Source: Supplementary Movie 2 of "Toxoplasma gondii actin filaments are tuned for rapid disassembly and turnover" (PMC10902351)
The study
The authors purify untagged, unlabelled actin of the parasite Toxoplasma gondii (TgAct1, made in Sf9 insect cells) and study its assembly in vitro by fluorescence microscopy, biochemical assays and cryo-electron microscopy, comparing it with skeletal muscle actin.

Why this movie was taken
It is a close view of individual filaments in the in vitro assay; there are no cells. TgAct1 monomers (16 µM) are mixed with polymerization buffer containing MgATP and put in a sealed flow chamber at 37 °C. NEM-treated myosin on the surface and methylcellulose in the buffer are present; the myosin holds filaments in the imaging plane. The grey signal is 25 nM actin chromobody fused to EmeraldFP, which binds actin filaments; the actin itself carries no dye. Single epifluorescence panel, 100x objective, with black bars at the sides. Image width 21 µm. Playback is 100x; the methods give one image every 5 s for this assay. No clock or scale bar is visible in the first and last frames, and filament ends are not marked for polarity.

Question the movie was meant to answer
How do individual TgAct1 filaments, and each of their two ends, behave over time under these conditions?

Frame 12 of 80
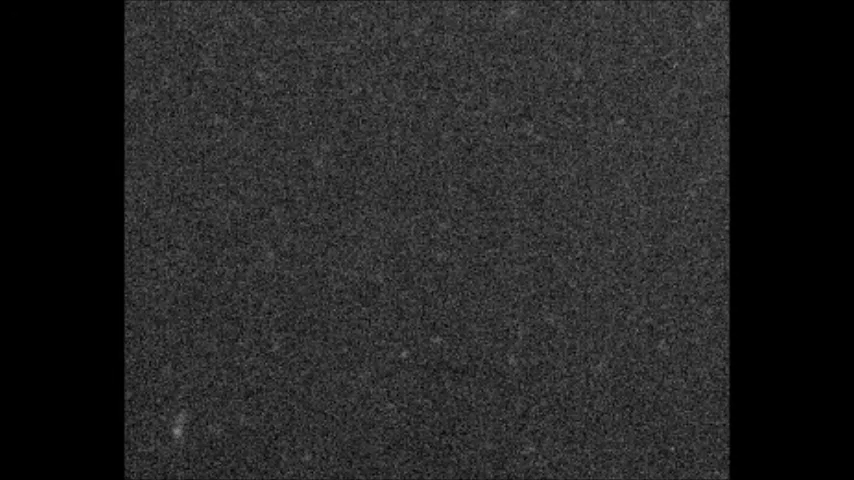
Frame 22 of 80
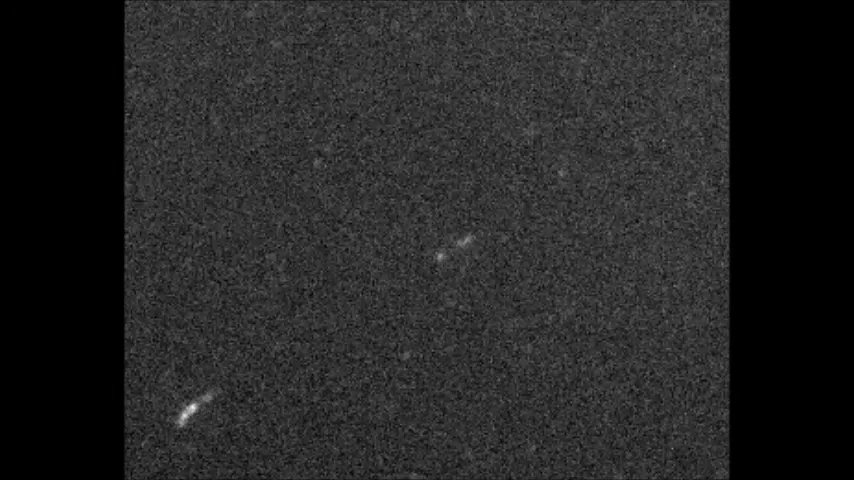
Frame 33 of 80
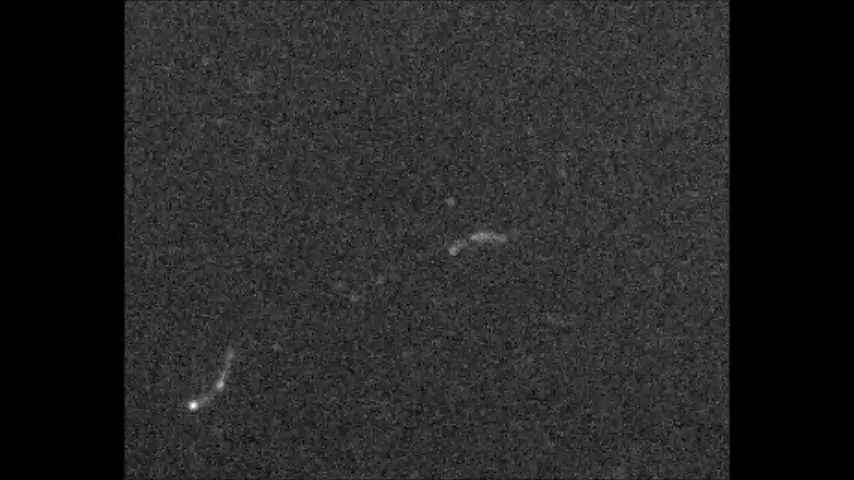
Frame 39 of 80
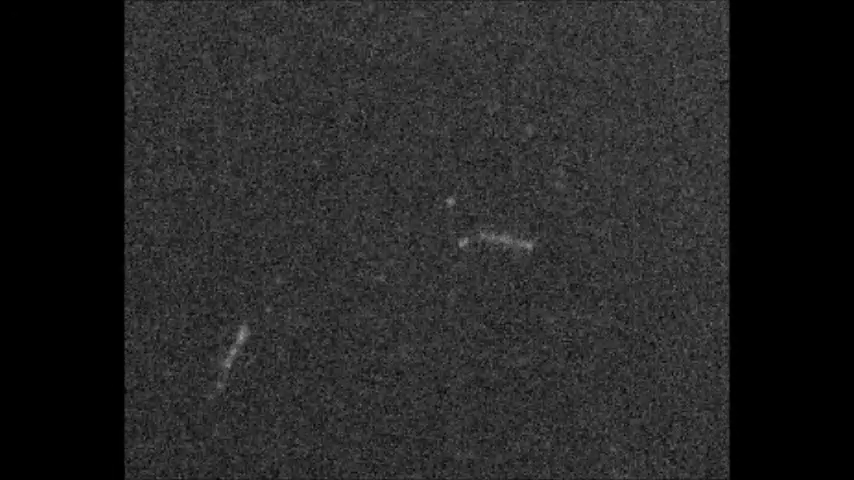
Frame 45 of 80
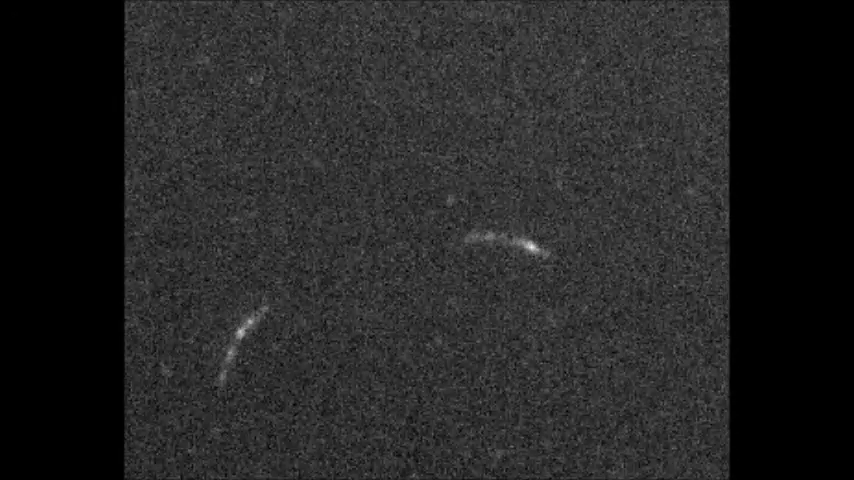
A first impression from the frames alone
Rear ends are stable after birth and only later switch to shrinking. The first filament's rear stays at its birth site from about frame 7 to 18, and the second's from about frame 16 to 27. Both then begin a retreat that continues, with interruptions, for the rest of the movie. If pointed-end loss depended only on free monomer, a rear below its critical concentration should shrink at once. A delay of some tens of seconds suggests that rear subunits must age (ATP hydrolysis, phosphate release) or that a starting contact must let go. The retreat begins while the tips keep growing, so monomer depletion is an unlikely trigger. The notes report the onset but do not treat the delay as a measurable ageing time. Only two filaments are available, and early retreat is close to the detection limit.

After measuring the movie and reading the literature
New actin filaments' rears pause before shrinking
In one movie the back ends of two of two newly seen parasite actin filaments stay still for about 35-45 seconds before they shrink, but equal or longer standstills occur later and in older filaments, so the wait is most simply one of many pauses and cannot be read as an ageing time.

Toxoplasma actin treadmills: it grows at one end and loses subunits at the other. The first reader saw the losing ends of two new filaments stand before shrinking, and suggested that the first subunits must age or a contact must let go. Neither cause can be tested here: no phosphate, nucleotide or tether series was filmed.

The hold is real in 2 of 2 filaments. After removing repeated images (53 distinct of 80), filament 1's rear stays within 0.13 um for about 42 s and filament 2's for about 35 s (bootstrap 32.5-47.5 and 25-37.5 s). They then retreat at 24 and 19 nm/s, near the paper's 6.9-8.3 subunits/s. Filament 1's front grows meanwhile, so monomer depletion is not the trigger.

The hold is not special to youth, however. The same two rears slow or stop again, for about 45% of the time after onset by hand-picked windows; filament 1's stops are the weaker ones. In Movie 1, 12 of 16 cleanly tracked rears move less than 0.7 um in 300 s, none moves the roughly 6 um expected for steady loss, and 121 of 160 half-minute windows are below 5 nm/s. Others run and then stop. Two standing rears, R20 and R13, belong to filaments whose other end visibly grows; for most others polarity is inferred. Subunits at a rear that stood for 300 s are at least that old, so ageing alone does not set a rear free.

Stop-and-go shrinkage with both filaments paused when first seen is the simplest account (about 65%; chance of two such starts about 0.2). Against it, both waits are similar, and Movie 1 newborns do not settle the matter: the best hold is zero in 3 of 3, but two of the three allow 35 s or more. A first ageing step followed by unrelated pauses is therefore not excluded. Birth itself is uncertain, since filament 1's first spot is as bright as its later 1-um self, though the signal fluctuates.

A contact is a fair rival: NEM-myosin is present and a fixed spot marks filament 1's rear until it moves. In skeletal actin, however, still pointed ends occur even free of the surface (PMC4375888), and depolymerization pauses were unrelated to phosphate content (PMC3181223).

The source paper excludes pauses from its rates and shows stepped rear edges in Fig. 1g; I found no onset delay or pause fraction there or in the supplements looked at. What remains is a small new case of known pausing.

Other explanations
1. A starting contact (NEM-myosin or surface) holds the rear and lets go: about 20%, and may be what causes pauses generally. For: F1's rear is a spot at a fixed site until onset; the filament shifts sideways later. Against: no myosin marker, no tether series; skeletal pointed ends were also inactive when swivelling free (PMC4375888).
2. Nucleotide ageing sets the first delay: about 12%. For: two similar delays (42.5 and 35 s); fronts keep growing, so monomer depletion is not the trigger; N1 and N6 allow such a delay. Against: rears watched for 300 s still stand (12 of 16); later stops in F1 and F2; N5 starts within 10 s. Ageing of the first subunits plus separate later pauses is NOT excluded. Skeletal Pi release half-time is 102 s (PMC3181223), which need not apply to TgAct1.
3. Detection artefact, repeated frames or drift: about 3%. Duplicates removed; flat to about 0.1 um; the two rears start at different times.
4. Photo-damage pauses: possible for later pauses; unlikely for a first pause that ends by itself. Not tested.

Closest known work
Nearest: PMC4375888 (opened at passages): skeletal actin pointed ends have a kinetically inactive state, mostly paused, also with NEM-myosin and on ends free of the surface. Same: pointed-end pauses, some while treadmilling. Differs: skeletal actin, much slower, no newborn filaments. What is left as new: only that two TgAct1 rears stood 35-45 s from first detection, and a pause count for TgAct1 rears in these movies.
PMC10902351 (source, opened at passages): pauses acknowledged and excluded; no delay after birth described.
PMC3181223 (opened at passages): Pi release half-time 102 s; depolymerization pauses unrelated to ADP-Pi content; skeletal, barbed end.
PMC6599135 (opened at passages): Plasmodium actin phosphate release and fragmentation; no single-end delay.
PMC5610305, PMC3188518, PMC9200798: search results only, not opened. Niedermayer 2012 (photo-induced pauses): known here only through PMC4375888.

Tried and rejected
First end tracker lost dim rears and was replaced (then 23); one run failed. First raw crops of filament 2 missed it through wrong coordinates. N3 and N7 could not be tracked because neighbours captured the tracker; kymographs N2 and N4 show no usable rear. My earlier reading that Movie 1 newborns show no hold was withdrawn after the hold fits. The first Movie 1 count included tracker jumps and was replaced by the clean one. Monomer depletion as trigger rejected: F1's front grows during the hold.

